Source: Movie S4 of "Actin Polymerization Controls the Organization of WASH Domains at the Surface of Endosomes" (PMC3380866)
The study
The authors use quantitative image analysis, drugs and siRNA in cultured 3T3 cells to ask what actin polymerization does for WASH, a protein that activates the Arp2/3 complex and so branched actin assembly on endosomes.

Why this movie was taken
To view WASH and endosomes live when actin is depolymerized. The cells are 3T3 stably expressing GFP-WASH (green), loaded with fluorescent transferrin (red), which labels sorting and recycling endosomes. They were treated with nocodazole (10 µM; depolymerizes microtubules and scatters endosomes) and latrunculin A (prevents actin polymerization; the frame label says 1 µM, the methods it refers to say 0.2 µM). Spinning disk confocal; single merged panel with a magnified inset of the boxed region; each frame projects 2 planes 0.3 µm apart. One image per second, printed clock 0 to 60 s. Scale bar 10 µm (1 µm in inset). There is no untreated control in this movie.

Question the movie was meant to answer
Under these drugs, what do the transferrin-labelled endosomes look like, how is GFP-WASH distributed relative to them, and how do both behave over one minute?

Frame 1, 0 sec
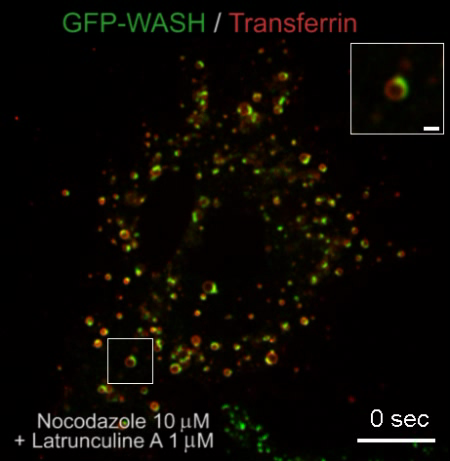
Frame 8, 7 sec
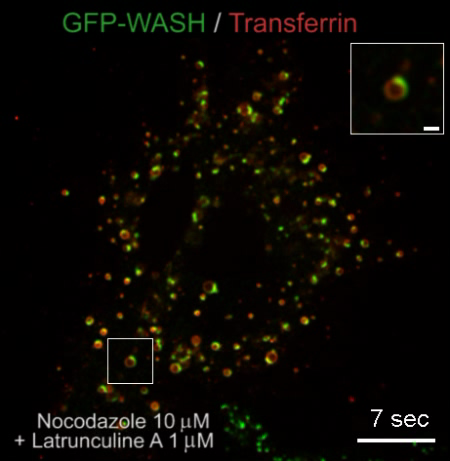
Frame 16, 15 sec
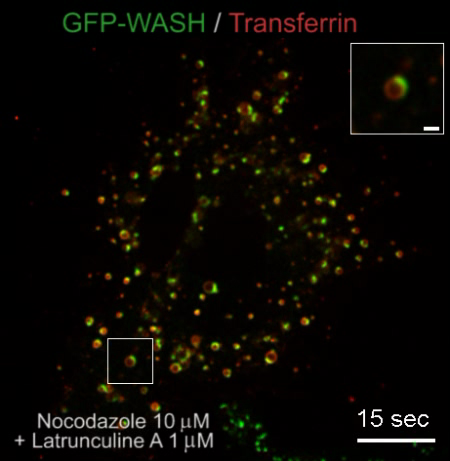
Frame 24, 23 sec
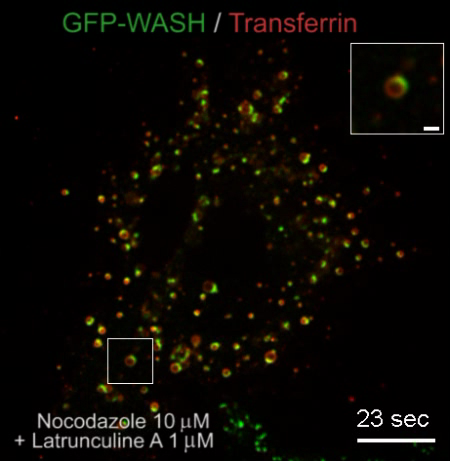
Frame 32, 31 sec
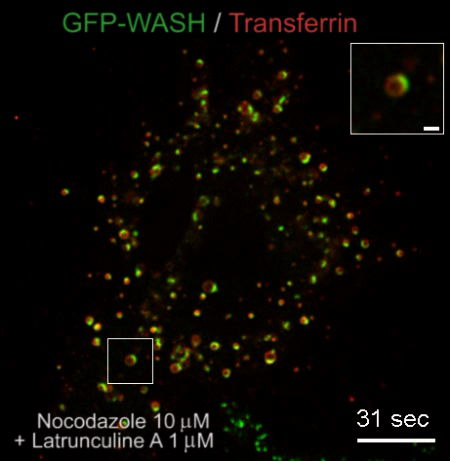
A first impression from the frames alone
Two separate WASH domains coexist for a minute on the largest endosomes, while most smaller ones show a single pole. Seen: the endosome below the nucleus keeps a wide crescent and a small opposing patch for 60 s, and another large endosome keeps two patches. Most small endosomes show one spot or cap. Knowledge: without a barrier, cohesive membrane domains should coalesce after they meet, and the time to meet grows with vesicle size. Inference: the number of domains may scale with endosome size, so large endosomes would be unfinished intermediates or recent fusion products that each brought a domain. Alternatives are pinning by latrunculin-resistant filaments, membrane curvature or contacts.

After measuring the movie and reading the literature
A few big endosomes keep two WASH patches
In one cell with actin disrupted, three large endosomes kept two separate patches of the protein WASH for a minute while most other large ones showed one, a size trend the source paper already plots and that this movie cannot test on small endosomes.

WASH sits in patches on endosomes and switches on branched actin there. The reader saw that, with actin and microtubules disrupted, two large endosomes keep two patches for a minute while most smaller ones show one, and proposed that number grows with size because patches on large vesicles take longer to meet.

The tests that would settle this (3D stack, longer tracking, actin marker) cannot be run on this movie, and the one same-membrane test that could be run came out partly against: the second patch lies further out than the main one in 60/61 and 52/61 frames, by 0.10-0.15 µm, about one pixel.

Both named cases are seen. Each has two maxima in 61/61 frames, about 1.35 µm apart and never closer than 1.18 µm. Across 80 tracked objects, persistent double peaks occur in 4 of 14 at or above 1.40 µm and 0 of 66 below, but only 2 of those 4 are clear two-pole rings. With the upper case, which segmentation missed, that makes three endosomes in one cell. Most large endosomes do not behave this way. Shrinking the good examples loses the second patch near 1 µm, so the movie cannot say that small endosomes have only one.

The favoured cause, domains that have not yet met, is inferred. Both patches move, which argues against rigid pinning, and the motion predicts that 49-86% of such pairs stay apart for 60 s. Movie S6 shows separate domains for one to three minutes after latrunculin, then coalescence, in 2 of 2 endosomes. But if this cell had already had the protocol's ten minutes of drug, free domains should nearly all have met. That, the outward offset, and a transferrin bump under the lower patch keep a docked vesicle or bud as a serious rival; an S6 neighbour docks and keeps its own patch.

The main point is in the paper. Fig. 7B plots domain number against volume in latrunculin, about one rising to about two, against five in control. The text says large endosomes have more domains, 'culminates at 2', that they coalesce 'whenever they meet', and compares them to lipid domains on artificial vesicles. Fig. S4B shows an arc plus a separate spot under latrunculin. Unreported is only the minute-long persistence on these transferrin endosomes; the Movie S4 legend mentions 'static' crescents. That is a small qualification. Whether the second patch is a steady state under long latrunculin is open and untested here.

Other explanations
1. The small patch is on a docked vesicle or bud (about 35%). For: further out in 60/61 and 52/61 frames; a transferrin bump at the lower patch, and a WASH-bearing neighbour touching the upper endosome near its main domain; an S6 neighbour docks and keeps its own patch to the end. Against: stays attached while shifting along the rim for 60 s; the offset is about one pixel and a circle fit to a slightly elongated ring can create it.

2. Curvature trapping or surviving filaments (about 10%). For: bump at the lower patch; residual cortactin peak in LatA, Fig. S1. Against: both patches move; no actin marker.

3. One continuous domain tilted through the section (about 5%). For: two planes 0.3 µm apart. Against: domains about 155-160 degrees apart, midpoint about 20 grey levels vs peaks of 100-230. A bridge above or below is not excluded.

4. Size trend as pure resolution effect: accounts for the absence below about 1 µm, but not for the trend in the paper's 3D counts on larger vesicles.

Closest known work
Nearest, opened: PMC3380866 (the source). Same cells, drugs, domains; domain number rises with size under LatA and domains coalesce on meeting. Differs: its counts are on Rab5Q79L-enlarged endosomes and it does not follow transferrin endosomes of Movie S4 for persistence. It cites an earlier HeLa result (its ref. 8), one domain on small and two on larger EEA1 endosomes; that original was not opened. Left as new: only that three transferrin endosomes here keep two patches for 60 s.
PMC8047104 (opened in part, review): says domains coalesce into one when actin polymerization is impaired; no size or persistence data seen.
PMC3098849 (not opened): actin perturbation gives a few enlarged early endosomes with several degradative vacuoles; not WASH.
PMC12499385 (not opened): branched actin stabilizes lipid microdomains on artificial vesicles.

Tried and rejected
Rigid rotation: 1-s angular steps at the lower endosome are uncorrelated (-0.13); at the upper one a correlation of -0.84 is best read as centre-fit jitter, so the centre-free chord was used. Ripening: opposite trends in the two endosomes. Bleaching and repeated frames: none. Small-endosome counts as biology: rejected by the shrinking control. Automated count of 4 persistent objects: cut to 2 after inspection. Movie S3 spot as a repeat: it leaves the ring.

